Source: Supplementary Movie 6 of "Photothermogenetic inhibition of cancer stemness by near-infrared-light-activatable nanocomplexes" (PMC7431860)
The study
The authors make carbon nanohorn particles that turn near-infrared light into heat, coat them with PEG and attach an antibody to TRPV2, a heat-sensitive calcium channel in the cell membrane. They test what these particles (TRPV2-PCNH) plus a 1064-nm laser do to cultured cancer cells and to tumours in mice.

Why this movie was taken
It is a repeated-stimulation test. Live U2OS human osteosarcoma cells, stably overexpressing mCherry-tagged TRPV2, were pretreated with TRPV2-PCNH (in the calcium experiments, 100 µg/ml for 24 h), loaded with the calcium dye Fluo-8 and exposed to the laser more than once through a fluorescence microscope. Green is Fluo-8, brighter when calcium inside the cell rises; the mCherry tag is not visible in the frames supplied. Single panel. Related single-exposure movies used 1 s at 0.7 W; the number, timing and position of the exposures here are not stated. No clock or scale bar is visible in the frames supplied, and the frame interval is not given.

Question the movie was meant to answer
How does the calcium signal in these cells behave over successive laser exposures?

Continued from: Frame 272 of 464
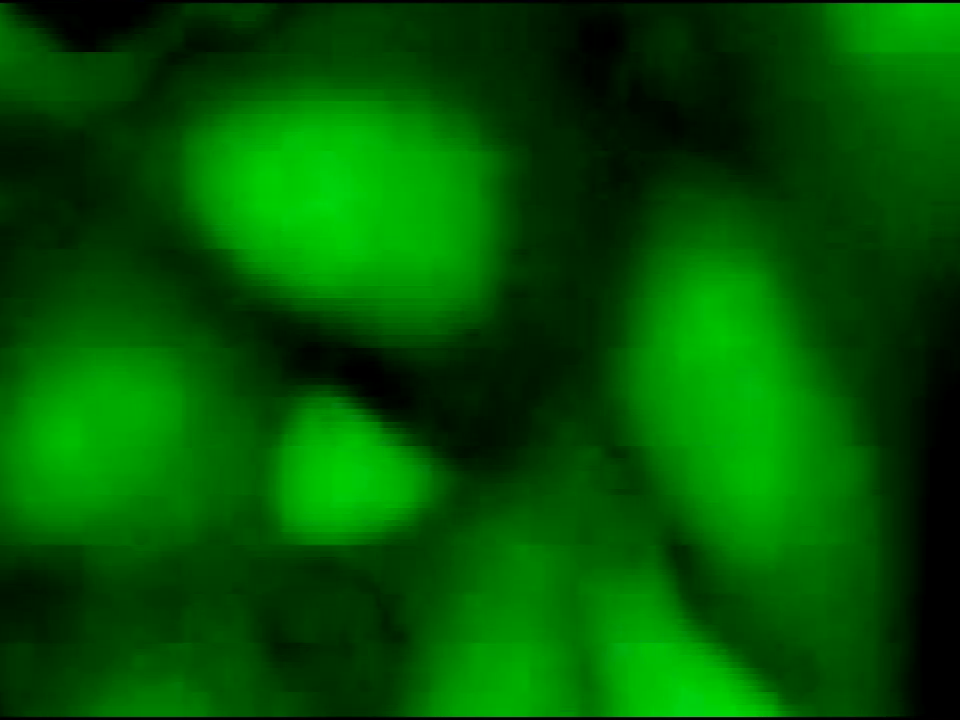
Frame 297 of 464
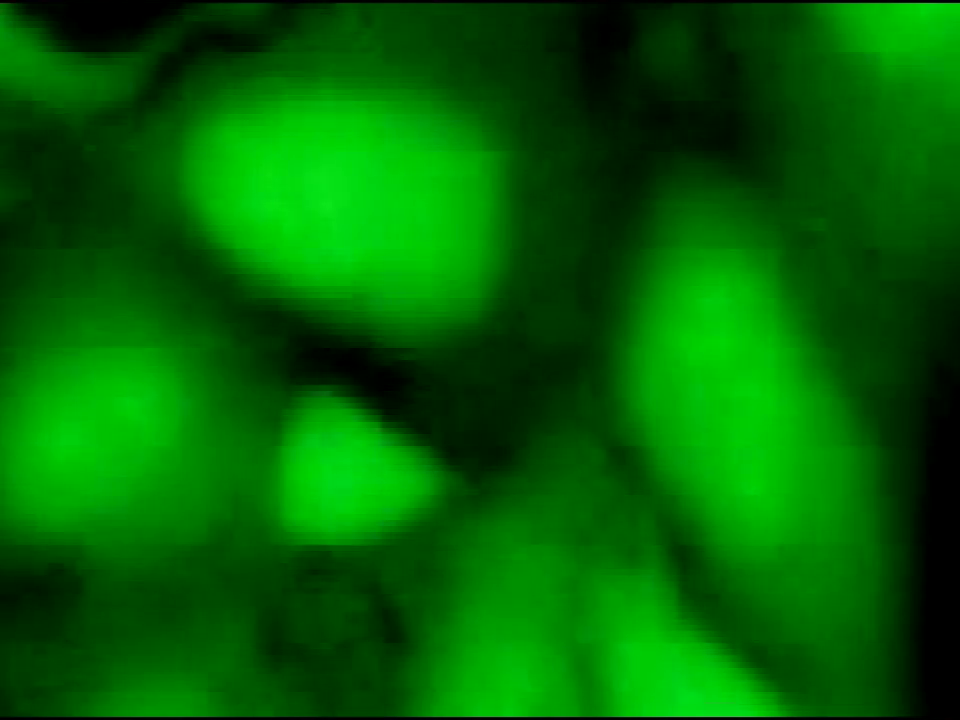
The cells probably stay warm for most of this interval and then begin to cool, with calcium remaining high throughout the fourth heating. Fluo-8 keeps sinking in the rounded, left-hand, elongated, small angular and lower-edge cells, nearly levels off, then jumps in all of them within a few frames, above where the interval began. The dim phase lasts roughly 25 frames, much like the second, which strengthens the case for timed laser exposures. If pumps had caused the slow decline, the cells would have needed a sudden, synchronous refill; dye regaining brightness on cooling is simpler.

The small angular cell dims along with its neighbours, so the earlier hint that a calcium gain was offsetting its loss now looks weak. No cell brightens during the warm phase, as some did in the second, so fresh TRPV2 entry is small, absent, or masked by dye dimming and near-saturation. Cell outlines and retained dye still argue against gross membrane rupture.

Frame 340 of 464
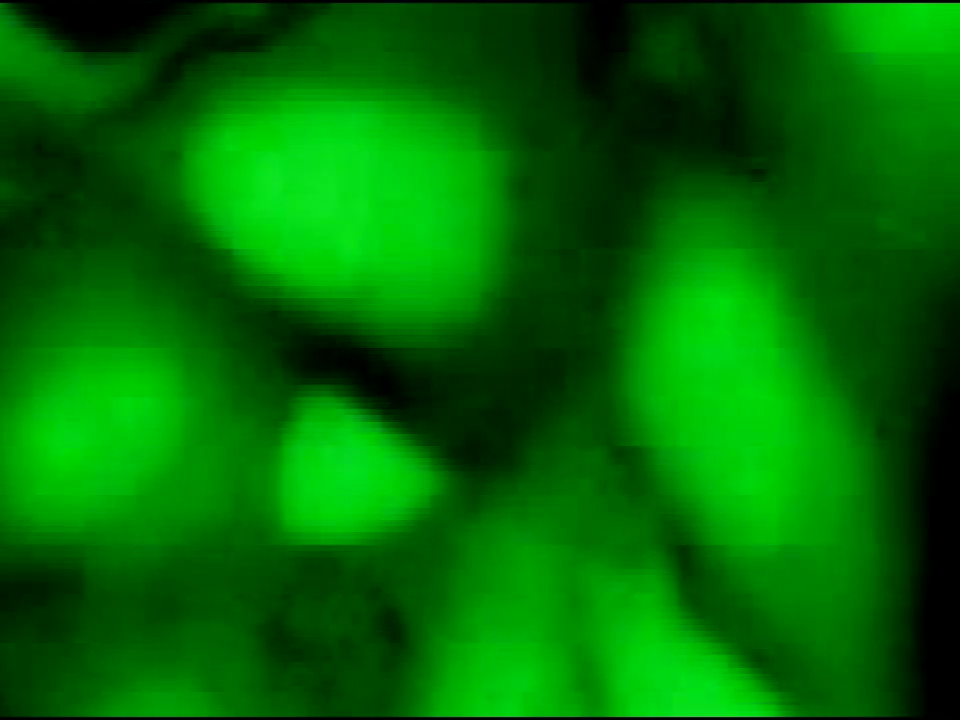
The cells return to a high-calcium plateau after the probable fourth heating, but slightly below the one before it. Fluo-8 gains a little in the rounded, small angular, elongated and lower-edge cells over the first several frames, as do the thin spread areas, then stays level within flicker. As after the second and third heatings, the brief shared gain is probably the dye finishing its recovery as it cools. The cell bodies settle some 2 to 6 per cent lower than after the third heating, and the upper-left cell and thin areas some 12 to 17 per cent lower.

This exposure therefore left no readable extra calcium load, yet the pumps have not brought any cell back toward rest. The small step down could be slow clearance, bleaching or a slight focus change in the thinnest parts. Desensitised TRPV2 is one explanation for the missing gain: in other work, calcium entry through TRPV2 depletes the membrane lipid PIP2 and quiets the channel. Yet a first heating of rodent TRPV2 can lower the threshold for the next (PMC11875310), so channels that stay partly active and sustain the plateau are also possible. Outlines and retained dye still argue against gross rupture.

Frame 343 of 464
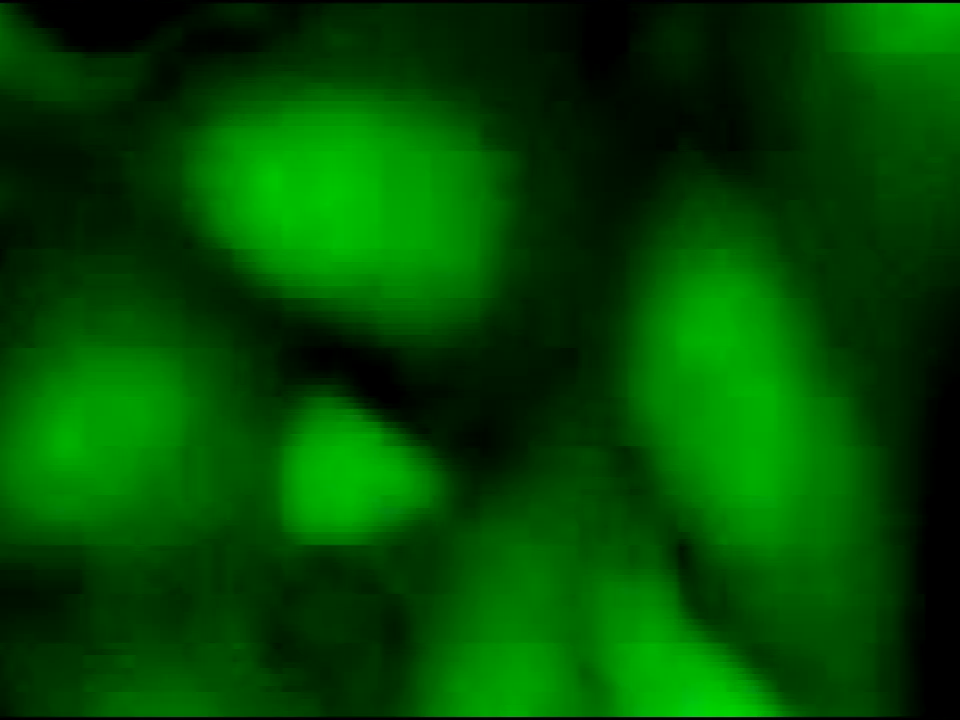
The cells are probably entering a fifth heating, and Fluo-8 is again dimmed by warmth before calcium itself can be judged. Signal drops in the rounded, left-hand, elongated, small angular and lower-edge cells together, and in the thin spread areas. Most of the loss comes in a single frame, with a smaller decline afterwards. That is hard to explain by pumps acting independently in each cell. The drop starts about 70 frames after the last one, which strengthens the case for timed exposures.

The right-hand lower-edge cell stays relatively bright, and it was also the clearest gainer during the second heating. It may be taking in calcium against the dimming, but a near-saturated starting level makes this weak. The rounded cell's margin softens slightly, so a focus shift, perhaps heat-driven, may contribute. No cell brightens above its plateau, so new TRPV2 entry is not evident, and there is no abrupt single-cell dye loss to suggest rupture.

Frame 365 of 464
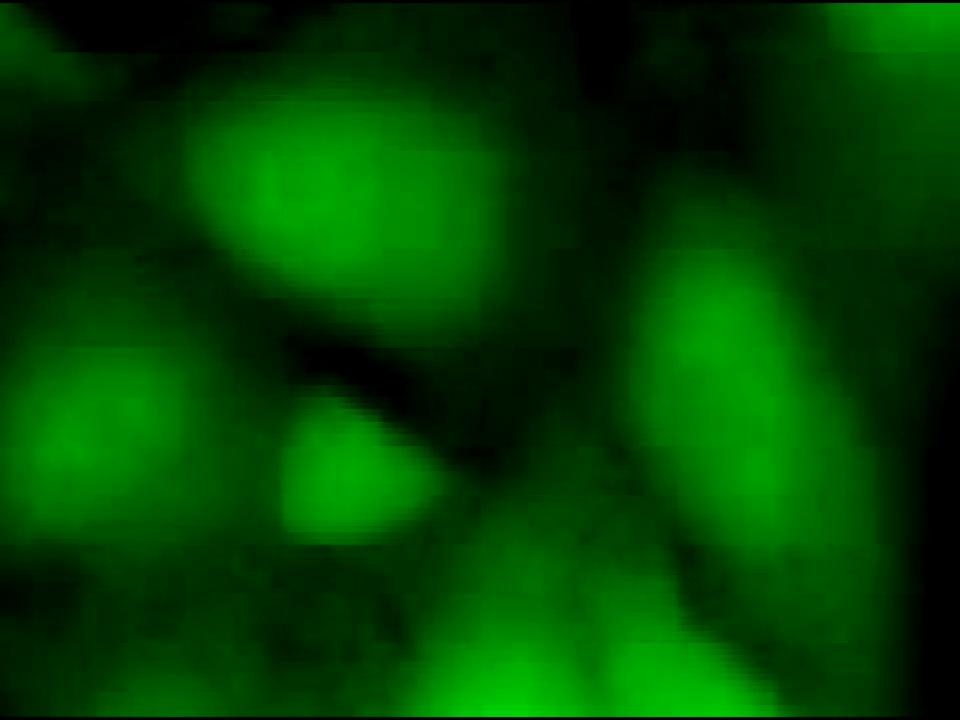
The cells probably stay warm through this part of the fifth heating, with calcium still high beneath dimmed Fluo-8. Signal sinks in the rounded, left-hand, elongated and small angular cells, mostly over the first third to half of the interval, then nearly levels off. This again suits dye approaching a steady temperature, although slow calcium clearance could contribute to the tail. No shared rebound has begun, so cooling is not yet evident.

A local event breaks this pattern at the lower edge over the last few frames. The left-hand lower-edge cell brightens by about a quarter, starting at its edge of view, and the adjoining part of the right-hand one and the dark space beside the pair brighten too, while every other cell stays dim. It grows from one image to the next, so it is not flicker. A burst of calcium entry through TRPV2 or store release in this cell is possible. Spread into the dark space also fits dye-filled fluid, or a bright cell fragment, coming from a cell just outside the view. The other cells keep their outlines and dye, with no sign of rupture.

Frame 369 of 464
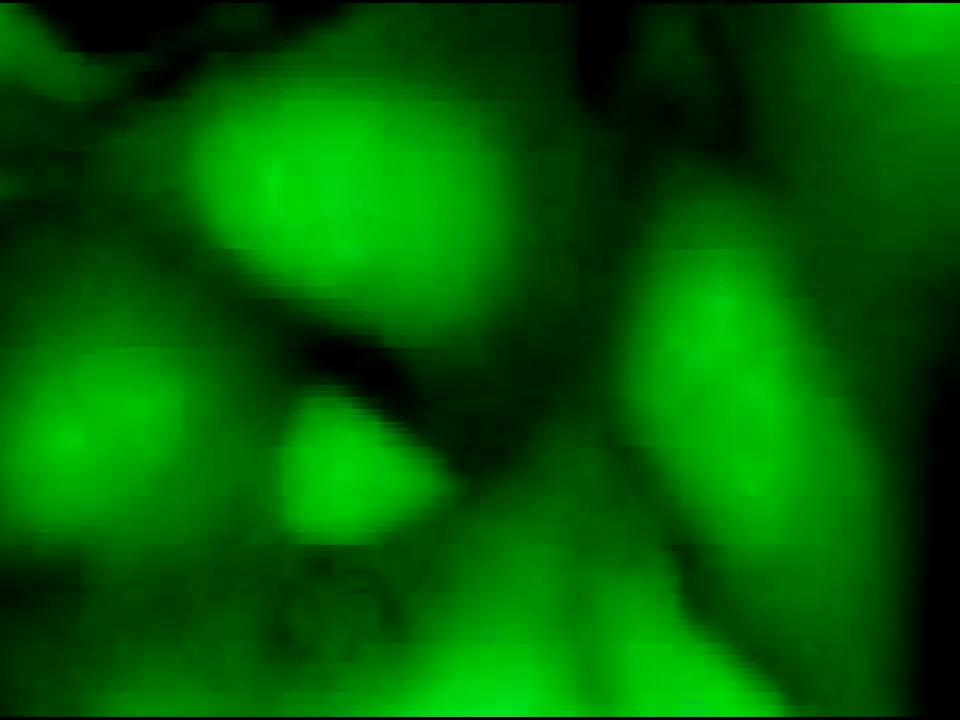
The cells are probably cooling after the fifth heating, while a separate bright burst spreads along the lower edge. Fluo-8 climbs quickly in the rounded, left-hand, small angular and elongated cells together, and in the thin spread areas, as expected of dye regaining brightness over calcium that stayed high. The dim phase again lasted about 25 frames, matching the second and fourth heatings and pointing to exposures of fixed length. Had pumps cleared calcium during the dim phase, every cell would have had to refill at once.

The left-hand lower-edge cell does not simply join this recovery. It began brightening before the others, overshoots its previous plateau, and the brightness advances from it across the dark space toward the neighbouring cell to its left. A calcium wave passing through thin overlapping cell margins could do this. Dye-filled fluid released from a damaged cell just outside the view could do so too, and fits signal crossing a space that is otherwise dark; the frames do not decide between them. A burst of TRPV2 opening or store release elsewhere could still hide within the shared rise. The cells in full view keep their outlines and dye.

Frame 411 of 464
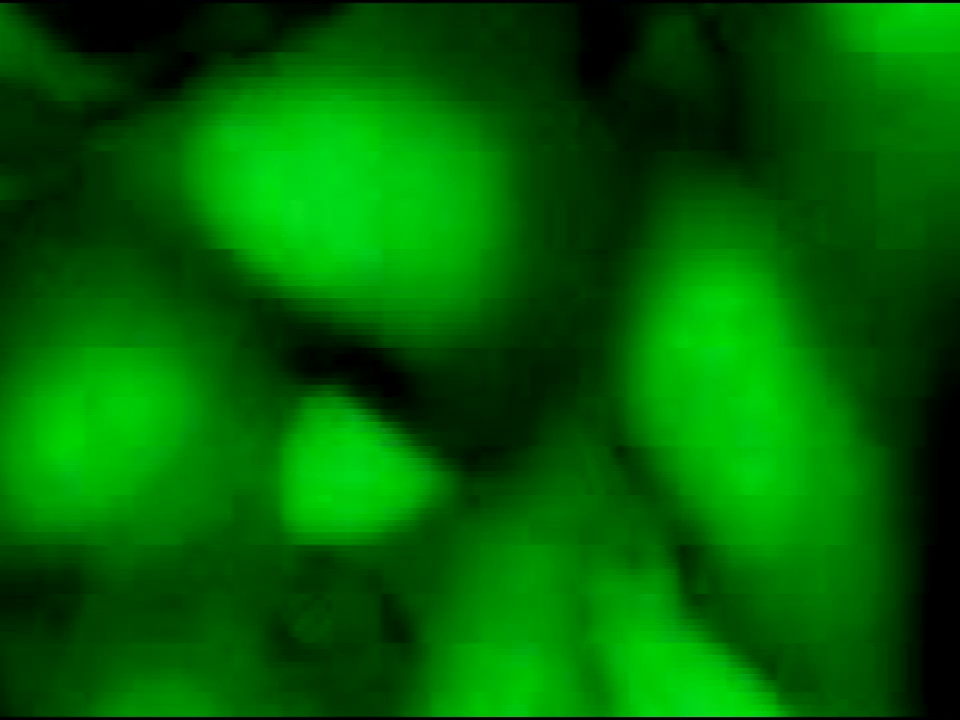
The cells are back on a high-calcium plateau after the probable fifth heating, again a few per cent below the last one, and the burst at the lower edge passes and fades. Its brightness moves on from the left-hand lower-edge cell, across the dark space, to the cell at the lower edge further left, which peaks about ten frames later and then dims by around 15 per cent. The left-hand lower-edge cell and the dark space fall back as it passes. This one-way, transient passage fits either a calcium wave that is then cleared or dye-filled fluid drifting along the edge and dispersing; the cells it crossed show no lasting gain.

The rounded, small angular and elongated cells gain a little over the first several frames, probably as the dye finishes recovering, then slip by only one or two per cent. Entry and removal are close to balance there, and this exposure adds no readable calcium load. The cell at the upper left edge behaves differently: it recovers less fully and loses about a fifth of its signal along the plateau, so it may be clearing calcium, leaking dye or thinning as it retracts. Elsewhere, outlines and dye are retained, still arguing against gross membrane rupture.

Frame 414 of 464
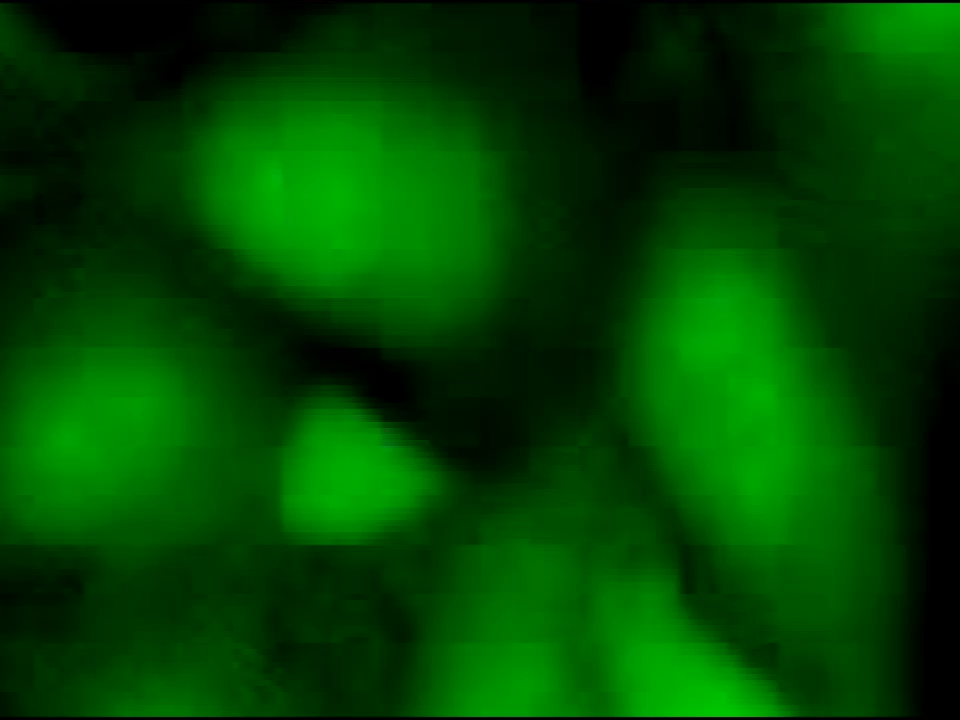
The cells are probably entering a sixth heating, with Fluo-8 dimmed by warmth over calcium that was still high a moment earlier. Signal falls in the rounded, left-hand, elongated, small angular and lower-edge cells together, and in the thin spread areas. The fall is still steep in the last frame, so the cells have not yet reached a steady temperature. It begins about 70 frames after the previous drop, as expected of a timed laser exposure.

Dimming throughout the cell bodies suggests that warmth is not confined to the nanohorns beside TRPV2. In water, heat spreads across a cell within milliseconds, so the whole cytoplasm, including its pumps and endoplasmic reticulum, is probably warmed too, although a heat-driven focus shift could contribute. The right-hand lower-edge cell dims less at first, then drops with the rest, so it gives little support for fresh calcium entry. Outlines persist, with no isolated dye loss to suggest rupture.

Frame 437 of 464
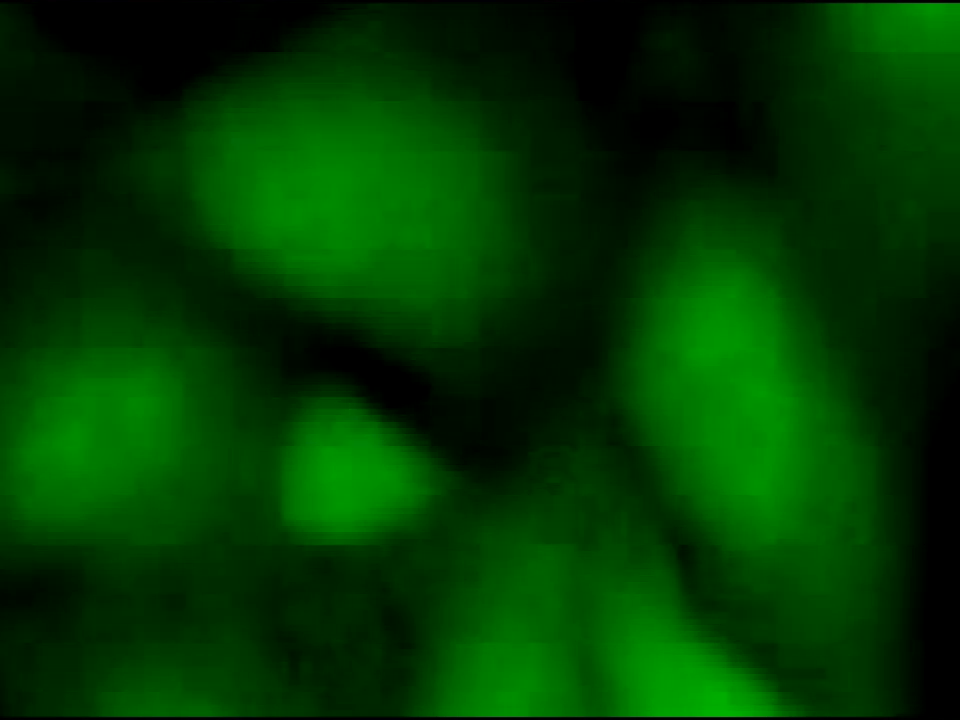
The cells probably remain warm through this part of the sixth heating, with most of the Fluo-8 loss still attributable to heated dye. The rounded, left-hand, elongated, small angular and lower-edge cells all dim, mostly over the first third to half of the interval, then drift down slowly, as in earlier exposures. No shared rebound has begun, so cooling is not yet evident.

The rounded cell loses proportionally more than the small angular and elongated cells and is still fading late. Stronger local heating from a larger nanohorn load could do this, as could some calcium clearance or slow dye loss, but its margin also softens, so a focus shift may contribute. Its recovery on cooling should help: a return to the old plateau would favour heating or focus, a shortfall clearance or leakage. No cell gains against the trend, so fresh TRPV2 entry is not evident, and no cell abruptly empties of dye as in rupture.

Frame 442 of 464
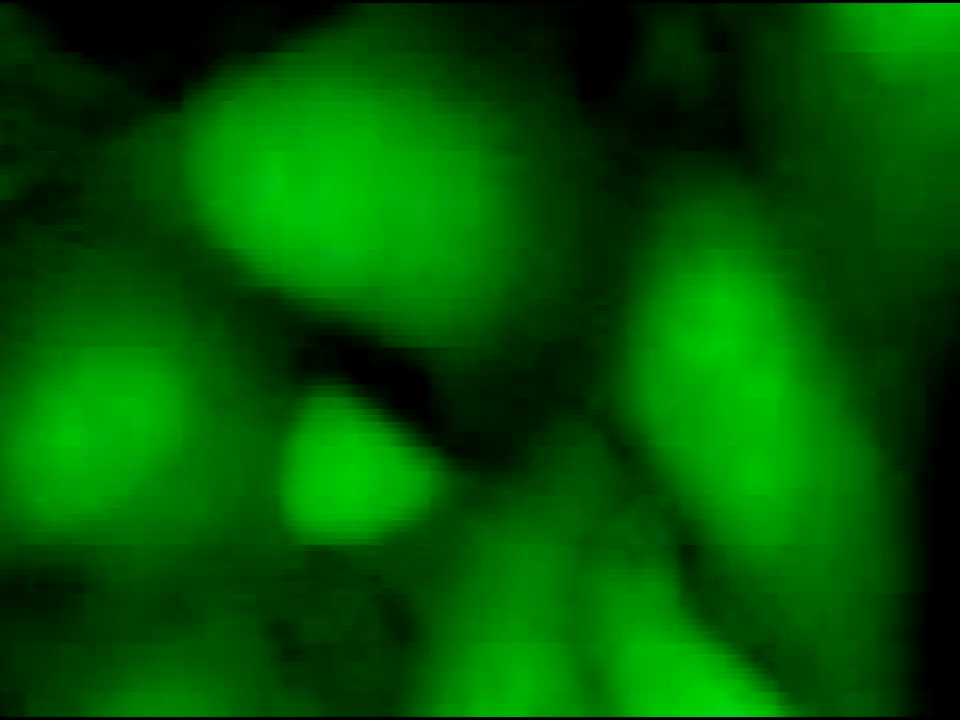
The cells are probably cooling after the sixth heating, with Fluo-8 regaining brightness over calcium that stayed high. Signal rises in the rounded, left-hand, small angular, elongated and lower-edge cells together, modestly at first, then steeply, then more slowly. That slowing suits dye approaching a cooler steady temperature. The dim phase again lasted about 25 frames.

The rounded cell rebounds at least as strongly, in proportion, as its neighbours, and its margin sharpens. This weakens the last note's suggestion that calcium clearance or dye loss caused its extra fading: leaked dye would not return, and exported calcium would have to re-enter just as the other cells brightened. Stronger local heating or a reversible focus shift fits better, although recovery to its full plateau is not yet shown. Renewed TRPV2 entry or store release could be hidden in the shared rise, but no cell breaks from the group. Outlines and dye retention still argue against gross membrane rupture.

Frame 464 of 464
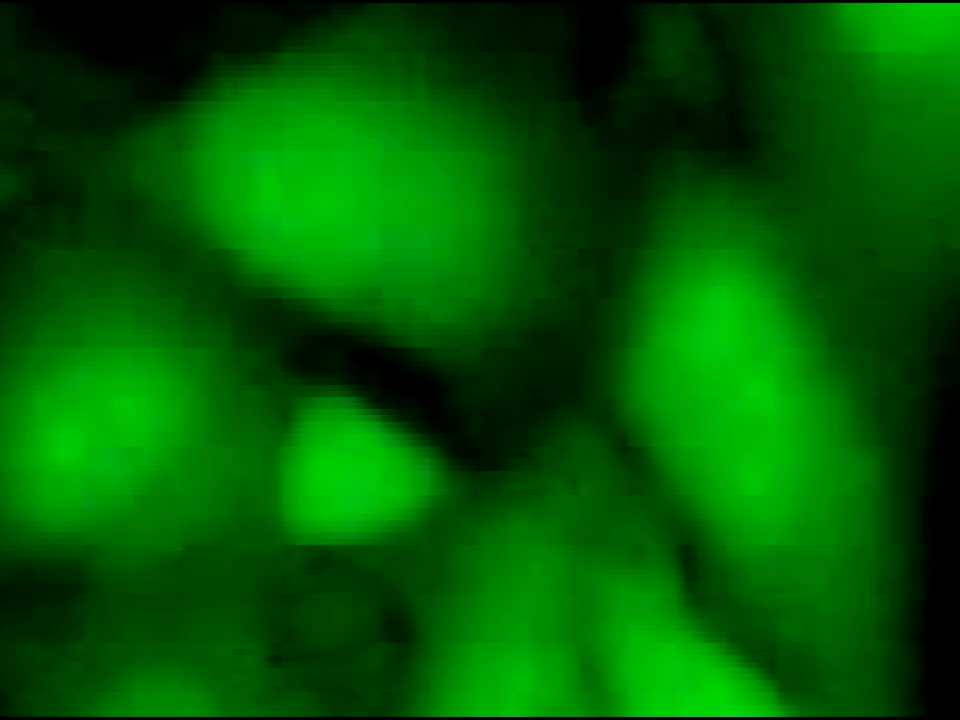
The cells end the movie with calcium probably still raised, but with Fluo-8 at its lowest plateau since the first response. The rounded, left-hand, small angular and elongated cells gain slightly over the first several frames. The rounded cell then slips by about 4 per cent and settles roughly a tenth below its previous plateau, while its neighbours fall short by 5 to 7 per cent. Its extra fading was therefore not fully reversible, which keeps calcium clearance or slow dye loss possible, although its margin is also softer than before, so a focus or shape change may contribute. The cell at the upper left edge fails to recover and ends near its starting level.

Across the movie, the cells load calcium in a staggered way, most of them gain again during the second dim phase, and later phases mainly swing together between dim and bright. I read the dim phases as laser exposures: in companion movies without nanohorns, cells show a shallow shared dip of the same length, about 24 frames, with no lasting rise. Bright phases triggered by the laser are therefore unlikely, although repeated entry hidden beneath the dimming is not excluded. Persistent calcium could eventually stress mitochondria. Most cells show no gross rupture here.

